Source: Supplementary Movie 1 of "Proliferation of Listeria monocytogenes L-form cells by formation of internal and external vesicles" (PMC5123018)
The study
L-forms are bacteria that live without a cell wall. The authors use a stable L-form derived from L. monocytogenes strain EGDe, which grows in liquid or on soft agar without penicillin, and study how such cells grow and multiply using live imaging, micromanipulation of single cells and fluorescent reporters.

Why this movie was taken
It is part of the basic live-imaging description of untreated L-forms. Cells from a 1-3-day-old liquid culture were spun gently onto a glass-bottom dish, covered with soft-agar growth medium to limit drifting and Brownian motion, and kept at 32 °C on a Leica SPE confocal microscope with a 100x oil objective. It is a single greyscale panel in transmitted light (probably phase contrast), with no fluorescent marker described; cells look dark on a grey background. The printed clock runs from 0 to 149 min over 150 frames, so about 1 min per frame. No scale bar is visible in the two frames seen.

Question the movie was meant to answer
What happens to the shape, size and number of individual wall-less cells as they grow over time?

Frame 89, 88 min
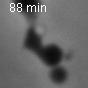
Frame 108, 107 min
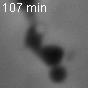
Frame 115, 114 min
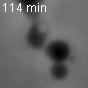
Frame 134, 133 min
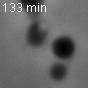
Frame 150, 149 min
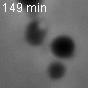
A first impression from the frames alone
A broad bridge fails within one frame interval, with no progressive pinching. Seen: the bridge is still continuous and about as wide as before at 113 min. At 114 min a pale gap has replaced it, the bulb is nearly spherical, the old body's broken end is rounded, and neither product has lysed. Established: septal division narrows a neck progressively, while septum-free scission is reported for other L-forms. Inference: the bridge thinned in depth (it paled over tens of minutes) into a flat sheet or weak cylinder, then collapsed under membrane tension and resealed. The odd feature is failure of a wide neck after about 45 min of apparent stability, which suggests a threshold in thickness rather than width.

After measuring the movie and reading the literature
Wide bridge between wall-less bacteria collapses abruptly
In one wall-less Listeria cell, a bridge about a micrometre wide to its bud kept its width for about half an hour and then vanished between two frames one minute apart without visible lysis; the halves later moved apart a second time, which may mean an unseen thread had still joined them.

What could not be tested comes first: at one frame a minute, with no membrane marker or depth stack, rupture cannot be told from very fast constriction, and a thin tether cannot be seen. The result rests on 1 of 1 bridge in this movie and one similar event in 1 of 2 other movies opened.

A wall-less Listeria cell puts out a bulb and stays joined to it by a broad bridge. The darkness threshold joining the two averages 60 in the ten minutes to 113 min and 28 in the next ten, with no intermediate frame. At 113 min the bridge was 12 px wide at half height, about 1.2 um by the bar in Figure 1a. Background and sharpness are steady, the free vesicle beside it is unchanged, and total darkness is kept within its scatter while the bulb gains. The abrupt loss is real, without visible lysis.

The phrase "no progressive pinching" needs narrowing: the neck shrank from 17.5 to about 11.5 px between 60 and 85 min, and only then held its width.

A second step follows. Mean centre distance goes from 25.8 to 28 px, holds for ten minutes, then reaches 30.3 px at 124 min as the residual link fades. A tether would explain this, but the evidence is mixed. Sliding separated cells together reproduces most of the link signal, the bulb's taper is irregular, focus dips for one frame at 124 min, and the bulb was approaching the body before the break rather than being pulled away. I put the tether at about 55%.

On mechanism, the reader proposed failure of a sheet thinned in depth. Calibrated against the neighbouring sphere, depth did fall faster than width, which favours thinning; but at 113 min it was 12.6 px against a width of 13.4, so the bridge was roughly round, not flat. Some paling is shared by the free vesicle. Collapse of an unstable neck fits best; its cause is untested.

In Supplementary Movie 2 a broad bridge at frame 258 is gone at 259, though its width was not measured, it may have been tapering, and some later frames overlap earlier values. Movie 3 was not a test.

The paper reports pinching, strands and an energy threshold; Figure 1a skips from 100 to 120 min. The nearest opened work shows protoplast dumbbells with a tether before fission, and neck closure before fission in synthetic vesicles. What remains new is modest: a measured, abrupt loss of a wide bridge in one cell.

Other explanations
1. Fast continuous constriction within the one-minute gap: not excluded; cannot be run at 1 frame/min. About 60% as the detailed mode, and compatible with neck collapse.
2. Flat sheet failing at a depth threshold: for - depth fell faster than width; against - final depth about equals width. About 15%.
3. Already separate compartments overlapping in projection, or tilt: for - body slightly out of focus, no z-stack; against - stepwise loss, bulb darkening, lasting position change, neighbour vesicle stable. About 8%.
4. FtsZ ring: the paper reports L-forms grow with the FtsZ inhibitor PC190723; not tested in this cell. Under 5%.
5. Push or pull from the touching vesicle or agar as trigger: vesicle intact and in place, but forces unmeasured. About 10%.
6. For the second step: bulb slipping or a stage/focus jolt without a tether. About 45% together; the jolt is less likely because the distance persists after focus recovers.
7. Splice or lysis: clock continuous, no loss of total darkness beyond scatter. About 1%.

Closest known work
Nearest: PMC10963365 (passages opened): Gram-positive protoplasts become dumbbells joined by a membrane tether, then undergo fission. Same sequence, different organism; left as new is only the measured one-minute loss of a ~1.2 um bridge after a ~30-min plateau in a Listeria L-form (n = 1, plus one abrupt loss of unmeasured width).
PMC5123018 (opened, source): same movie, pinching, strands and fission threshold; no timing or width found.
PMC7021675 (passages opened): GUV dumbbells with closed necks, then neck fission over a free-energy barrier; synthetic vesicles.
PMC4244569, PMC5390494, PMC3603455 (passages opened): FtsZ-independent blebbing, tubulation and spontaneous scission; the latter two add a need for membrane fluidity. No bridge kinetics in passages read.
PMC7434903 (passages opened): B. subtilis L-form division under confinement; nucleoid recoil within the first 3-min frame after division.
PMC9961397 (passages opened): simulated budding and tubulation of growing vesicles.
PMC3368840 (passages opened): Listeria intracellular budding.

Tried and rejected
A fixed straight scan of the Movie 2 neck missed the break visible in a check because the neck moves; discarded for a minimax-path measure that detects it. Residual gap darkness as proof of a tether: rejected after the shift control. Neck fits at wider assumed blur hit the base limit at early times and gave larger, not smaller, depths; only fits at the vesicle's blur were used. Other separations in Movie 2 (frames 110-126, 162-186) were too crowded to score, so the count of abrupt versus gradual pinches there is unknown.

